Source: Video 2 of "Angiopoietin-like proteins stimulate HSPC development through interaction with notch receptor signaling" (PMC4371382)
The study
The authors use zebrafish embryos and cultured human cells to ask how angiopoietin-like proteins and Notch signalling act in the development of blood stem and progenitor cells. Earlier work showed that these cells arise from endothelium in the ventral wall of the dorsal aorta.

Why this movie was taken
It is the control for embryos expressing constitutively active NOTCH (NICD) in endothelium. A live Tg(kdrl:Hras-mCherry);casper embryo carries mosaic injected drl:eGFP and kdrl:eGFP, without NICD. Red: membrane mCherry in all endothelial cells. Green: eGFP in cells carrying the injected transgene. Top panel: merge, with dorsal aorta (DA) and posterior cardinal vein (PCV) labelled; bottom: GFP alone in grey, with numbered arrows on two transgene-containing cells. Spinning disk confocal, maximum projections; imaging began at about 28 h post-fertilization and ran 24 h, one stack per 10 min. No clock is printed, and it is unsure how much of the 24 h this 32-frame file covers. Scale bar probably 25 µm (stated for the companion video).

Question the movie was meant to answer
What do the numbered GFP-positive cells do over time in a control embryo, in position, shape and contact with the vessel wall?

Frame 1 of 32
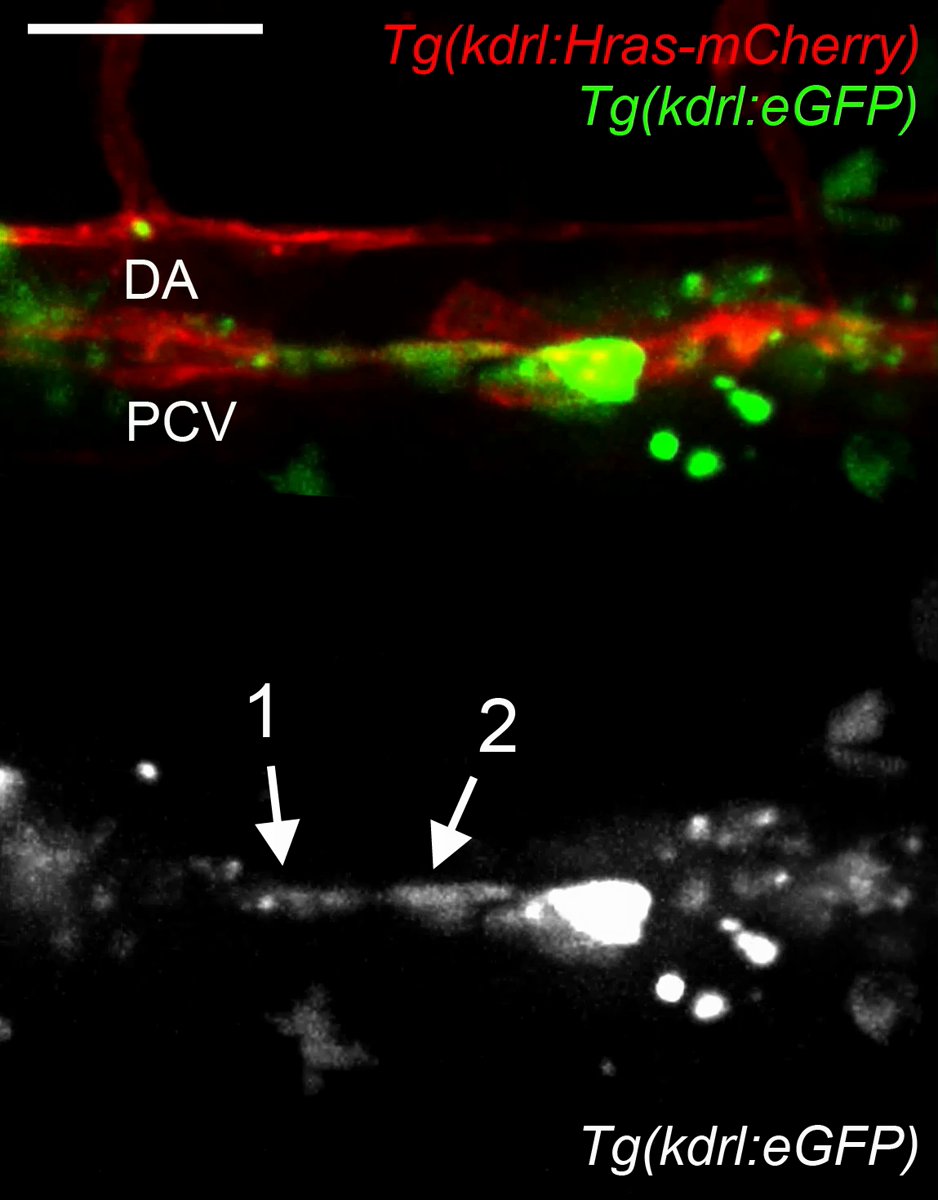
The ventral wall of the dorsal aorta is still a flat endothelial sheet at the two numbered cells: each lies as a thin, GFP-positive strip along the floor of the aorta, where it faces the posterior cardinal vein. mCherry in endothelial membranes outlines the aortic roof, with intersegmental vessels rising from it, and the tissue between the artery and vein.

In zebrafish, earlier work showed that some of these floor cells are hemogenic. From roughly 30 hours onward they bend or round up over hours and leave the wall into the space beneath the aorta, usually without dividing, though some do divide on the way (PMC6105311, PMC11136496), and many then enter the vein. This endothelial-to-hematopoietic transition depends on Notch signalling to specify hemogenic cells, followed by activity of genes such as runx1 (PMC8539454). The control asks what marked cells do without added NICD, so their Notch signalling should be endogenous.

GFP here reports inherited transgene and endothelial promoter activity, not blood fate. The much brighter, thicker cell beside cell 2 may simply carry more transgene copies, and its bulk could mean early rounding or just saturated signal. The bright round bodies beneath it could be detached cells or fragments; one frame cannot tell. Cells 1 and 2 show no rounding yet, so whether they are hemogenic or ordinary aortic endothelium remains open.

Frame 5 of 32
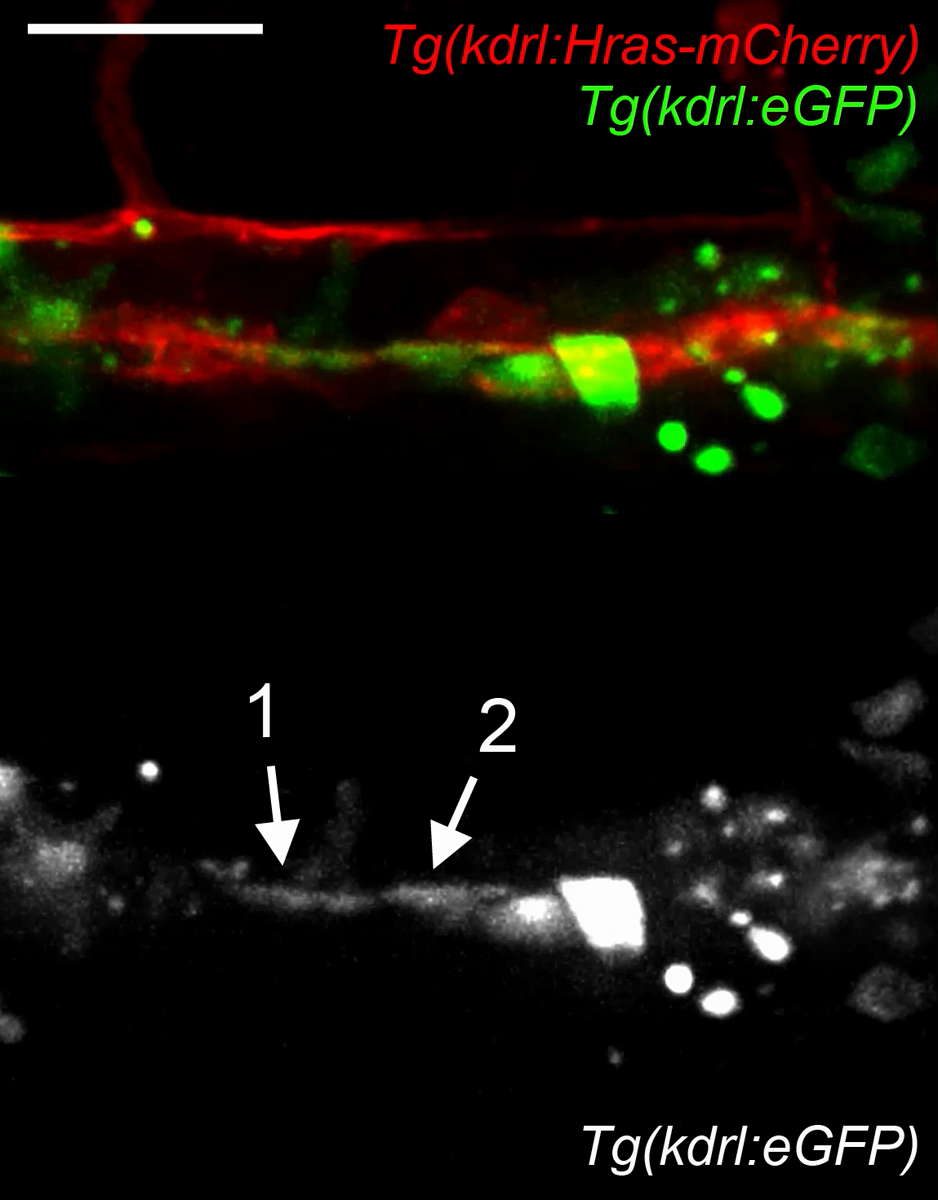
Cells 1 and 2 still behave as settled endothelium: both stay thin, stretched along the aortic floor and continuous with it, with no sustained bending or rounding.

The bright neighbour, in contrast, is remodelling. It pulls in its tapered end over the first frames, then becomes a compact wedge with a flat upper edge level with the aortic floor and its bulk toward the vein. Actomyosin contraction and remodelled junctions probably drive this. It could be early endothelial-to-hematopoietic transition, but the cell has not left the wall. Its retraction also corrects my first reading: a separate, dimmer GFP-positive cell lies between it and cell 2.

The round bodies below keep nearly the same arrangement, arguing against circulating or actively crawling cells; they may be lodged fragments. A faint, irregular cell seen below the floor, then against cell 1 and later above it, may be one migrating leukocyte or several, since drl:eGFP can mark blood lineages. That transient overlap should not be read as cell 1 budding.

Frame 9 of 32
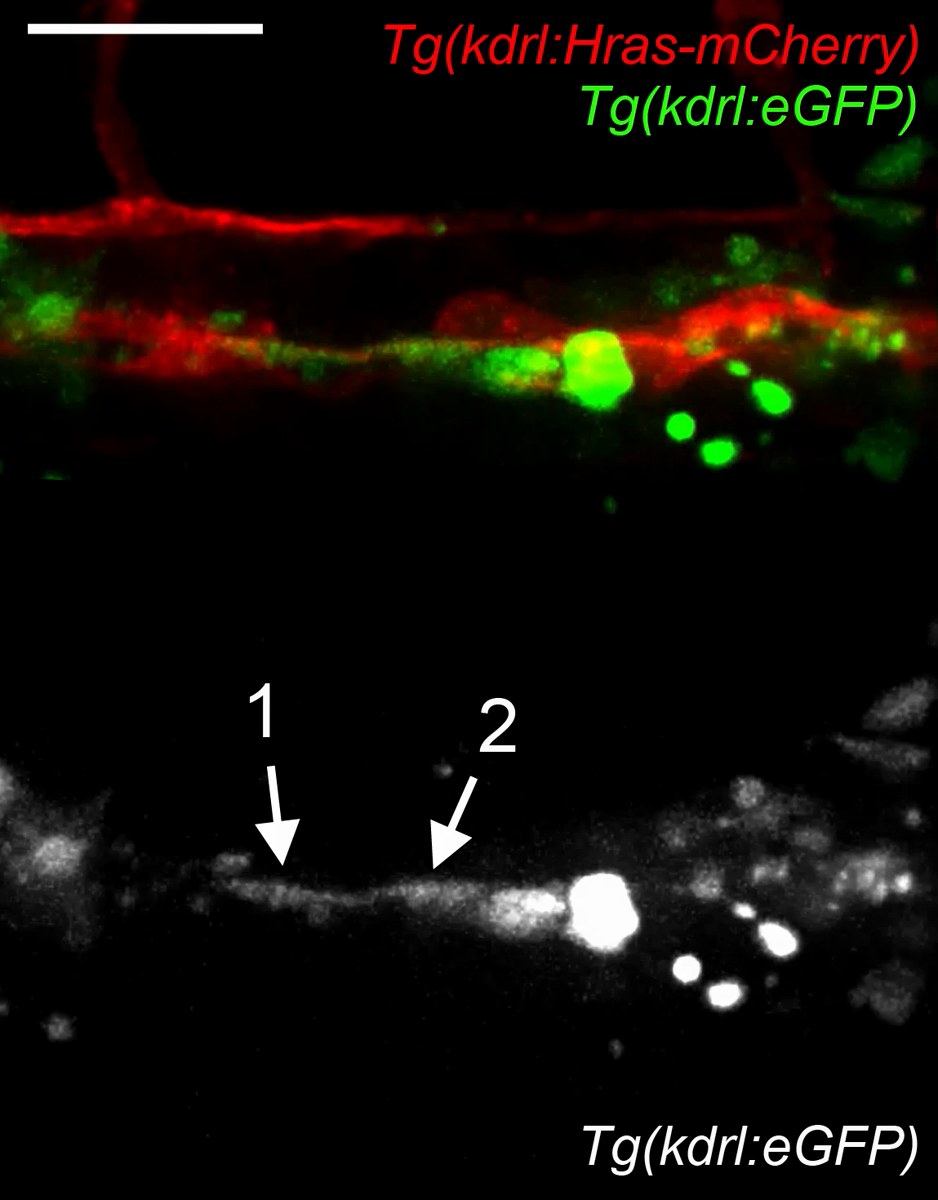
The bright cell beside the dimmer neighbour of cell 2 is rounding up while still at the aortic floor. The change is not steady: the wedge first sends its upper corner back out along the floor toward cell 2, then pulls it in and becomes a compact, nearly round cell that holds this form in the last two frames. This suggests that cortical contraction is overcoming its spread attachment to neighbouring endothelium, as expected in endothelial-to-hematopoietic transition. Mitotic rounding or early death could look similar, but no division or fragmentation is visible. It has not detached, and the projection cannot show which junctions remain.

Cells 1 and 2 stay elongated and continuous with the floor, so rounding is not shared along this stretch of wall. The faint cell seen above cell 1 is gone by the next frame. A small lump then hangs under cell 1, shrinks to a tag over the next frame and is only a trace afterwards; it could be a piece of the passing cell or a brief bulge of cell 1, which otherwise stays about 2 µm thick. Another GFP-positive cell appears only briefly near the stationary round bodies, probably also in transit.

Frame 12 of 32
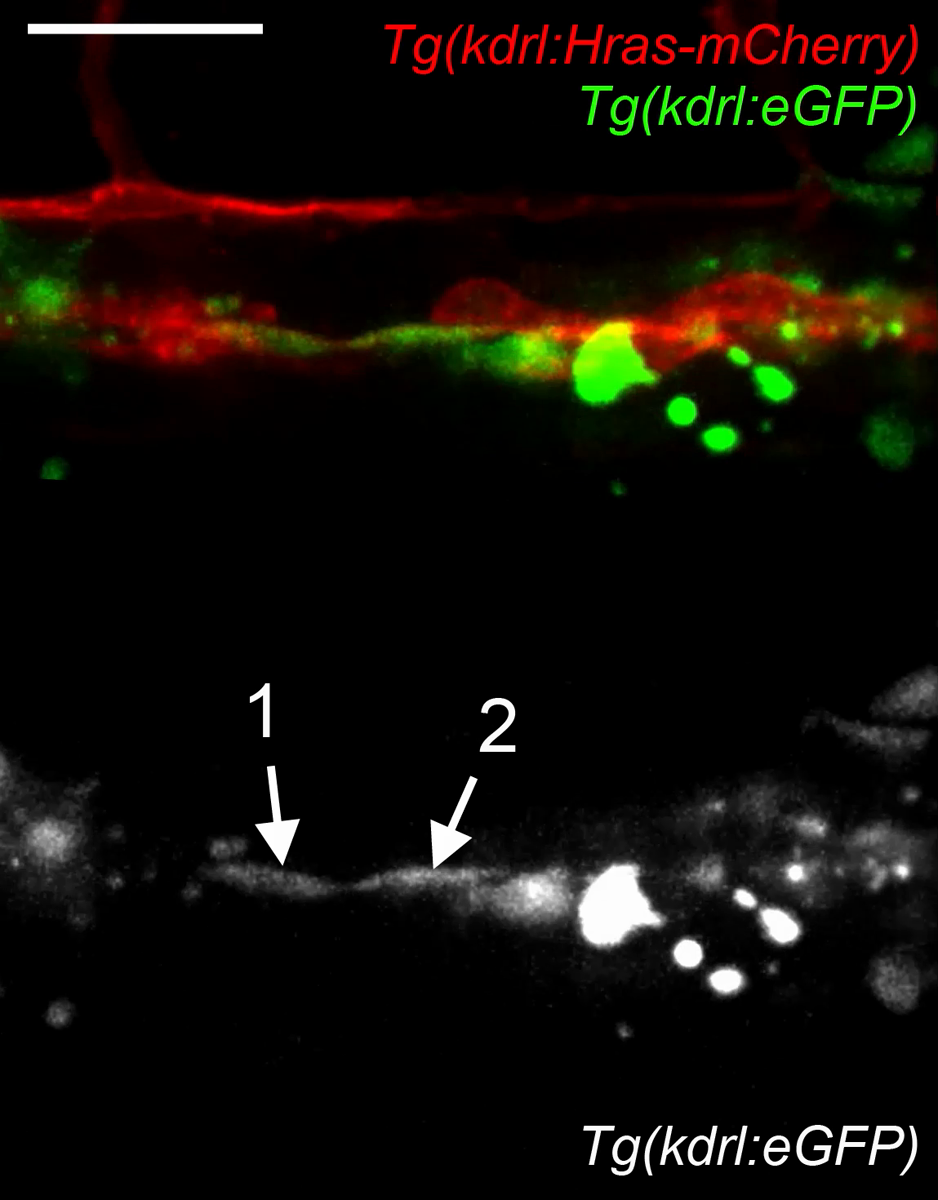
The bright cell has not stayed round: it becomes asymmetric and protrusive while keeping contact with the aortic floor. A small point appears on the flank facing away from cell 2, then lengthens over the next two frames along the underside of the mCherry-labelled tissue. Meanwhile its broad top narrows to a blunt apex at the floor, leaving most of the cell body below, toward the vein. By the end a slim dark gap separates it from the dimmer neighbour. This fits a cell reducing its wall contact and probing the sub-aortic space, probably by actin-driven protrusion; in other zebrafish embryos, cells still attached to the floor send out such extensions hours before release (PMC6105311). Renewed protrusion without division or fragmentation makes mitosis or death less likely than I allowed earlier. Endothelial-to-hematopoietic transition remains the better guess, though detachment is not shown.

Beyond the bright cell, a stretch of floor without obvious GFP rises into the aortic lumen as a thin mCherry-outlined arch over a paler interior. It comes to within about 5 µm of the roof, then sinks by about 1.5 µm over the next two frames. It may be an unmarked endothelial cell bulging or a fold in the wall.

Cells 1 and 2 stay thin and flat. Cell 2 now resolves as a strip running above the dimmer neighbour, which lies on its venous side.

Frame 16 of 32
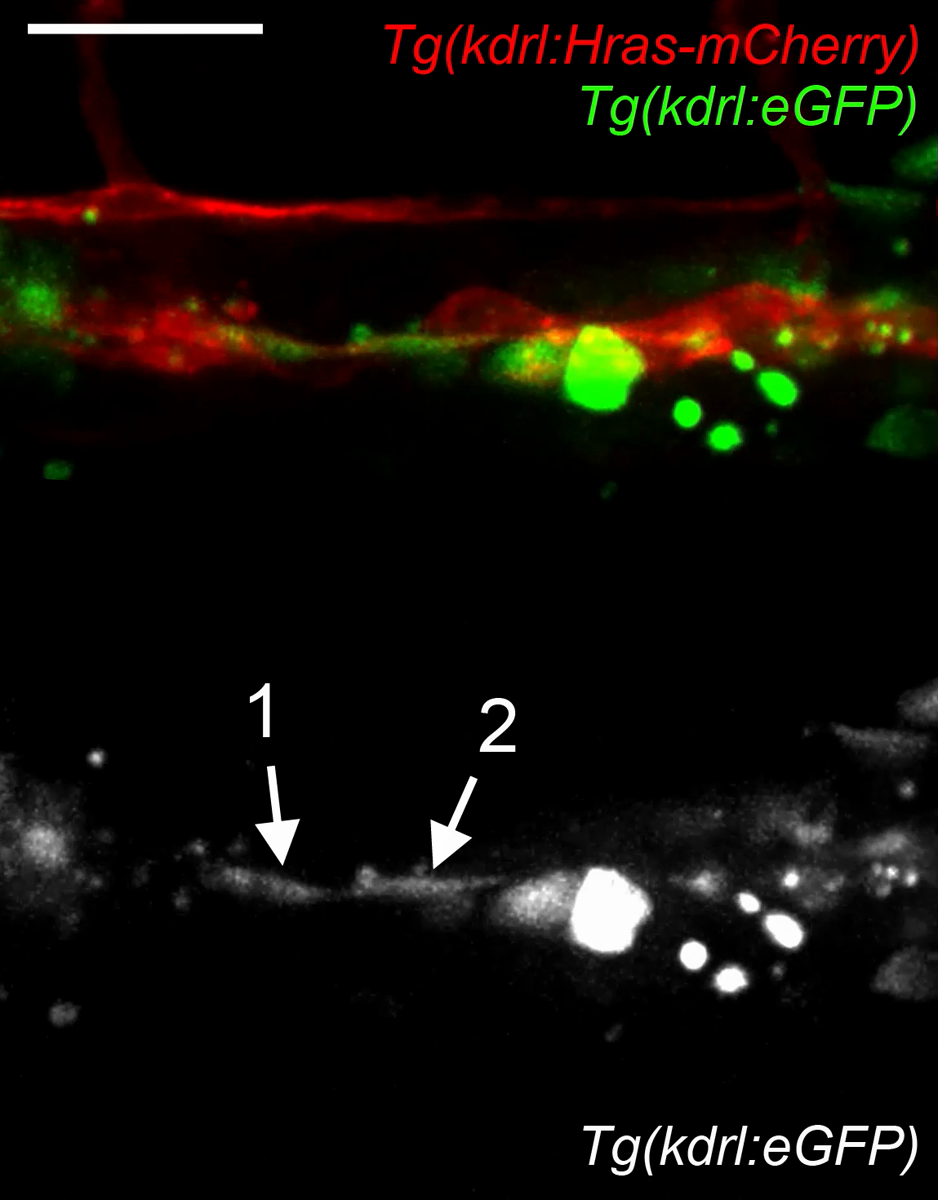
The bright cell withdraws its protrusion and rounds up again at the aortic floor. The protrusion thins, then gives way to a short-lived ruffled or blebbed flank before the cell becomes compact, with a broader top against the floor and no gap from its dimmer neighbour. So the narrowed apex and gap I read as shrinking wall contact were reversible. Alternating actin-driven protrusion and cortical contraction probably underlie this; it remains compatible with endothelial-to-hematopoietic transition, but the cell has not detached and its fate is open.

The dimmer neighbour now shortens too. Its tapered extension under cell 2 persists until the last frame, where its body is a compact wedge against the bright cell, leaving only faint signal beneath cell 2. This may be the start of its own retraction, but one frame cannot establish it.

Cells 1 and 2 remain thin and flat along the floor. The new small spots on cell 2's strip could be membrane blebs or passing fragments, and are not evidence of rounding.

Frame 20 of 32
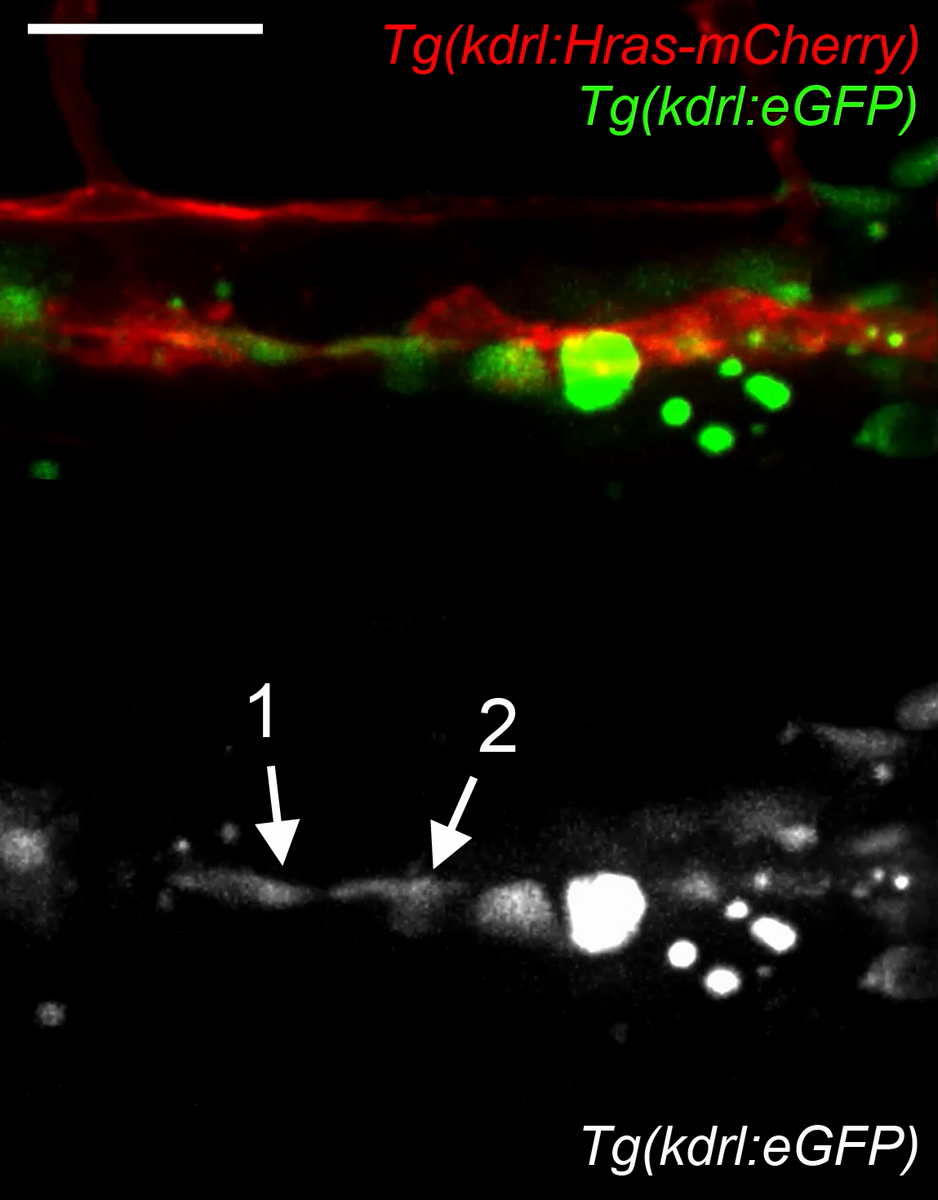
Cell 2 draws back the end that ran above its dimmer neighbour: between frames 17 and 18 its strip shortens from about 16 to about 13 µm, and the remaining end thickens slightly while staying at the floor. Contraction or loosened adhesion could do this; the projection cannot say which. Cell 1 stays thin and elongated. Both numbered cells also shift about 2 to 3 µm away from the bright cell, but the nearest intersegmental vessel shifts with them, so this looks like movement of the whole tissue rather than crawling.

The two unnumbered cells keep changing shape without leaving the floor. The dimmer neighbour first reaches back beneath cell 2, so the retraction I suspected did not last. Its body then shifts toward cell 2, opening a gap from the bright cell that is crossed by mCherry-positive membrane, before it returns as a plumper, rounder cell and nearly closes that gap. The bright cell flattens its side facing the gap, pushes out a blunt lobe on the far side, then withdraws it. Such cycles probably reflect actin protrusion competing with cortical contraction while the cells hold some attachment. They could precede emergence, but motile cells lodged beneath the endothelium might behave similarly.

The dim bulk still under cell 2 could be a thicker part of cell 2 or another cell. The spots on cell 2's strip have gone, favouring passing fragments or transient blebs.

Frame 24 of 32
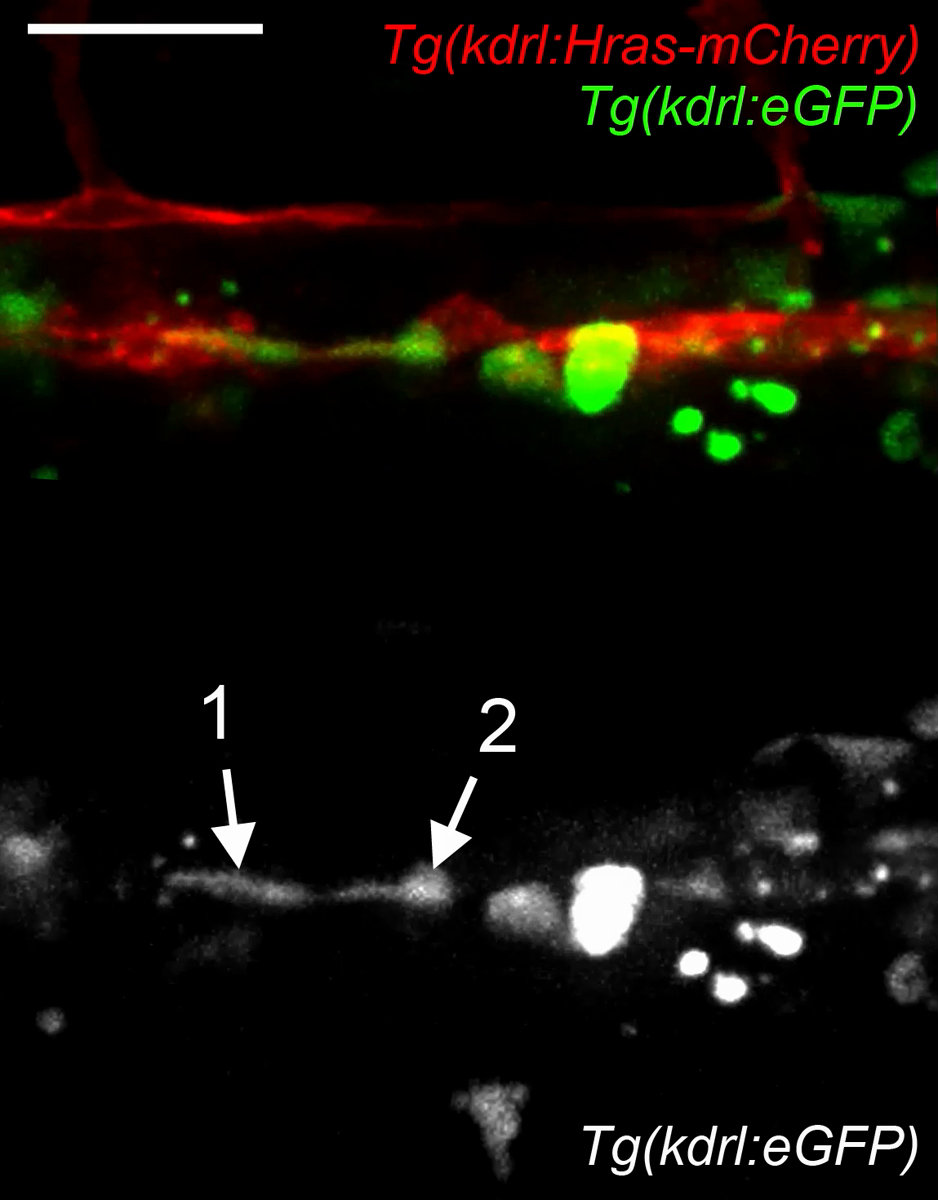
Cell 2's shortened end now bunches up, its clearest hint yet of rounding. Its dim underside spreads, bunches up again, then largely disappears as the end facing the dimmer neighbour gathers into a small, brighter knob at the floor, trailing a thin strip toward cell 1. Contraction drawing cytoplasm into one end could do this, perhaps as an early step of emergence, but a cell overlapping in the projection is also possible and one frame cannot establish it. Cell 1 stays flat and elongated.

Beyond the bright cell, the mCherry-outlined bulge collapses: its top drops about 2 µm within one frame, leaving a straight, strongly labelled floor. A bulging endothelial cell could have flattened or left the wall, or a fold could have been pulled straight; no released cell is visible to decide.

The dimmer neighbour stretches toward cell 2, nearly bridging the gap, then rounds up again, leaving about 3 µm clear, so its cycling continues. The bright cell passes through a lobed shape and lengthens across the floor, its top still overlapping endothelial mCherry, so there is no sign of release. A small, intense body seen once between these two cells may be a shed bleb or passing debris.

An irregular GFP-positive cell appears well ventral of the aorta and shifts dorsally, probably a migrating blood cell; none of the tracked cells left to produce it.

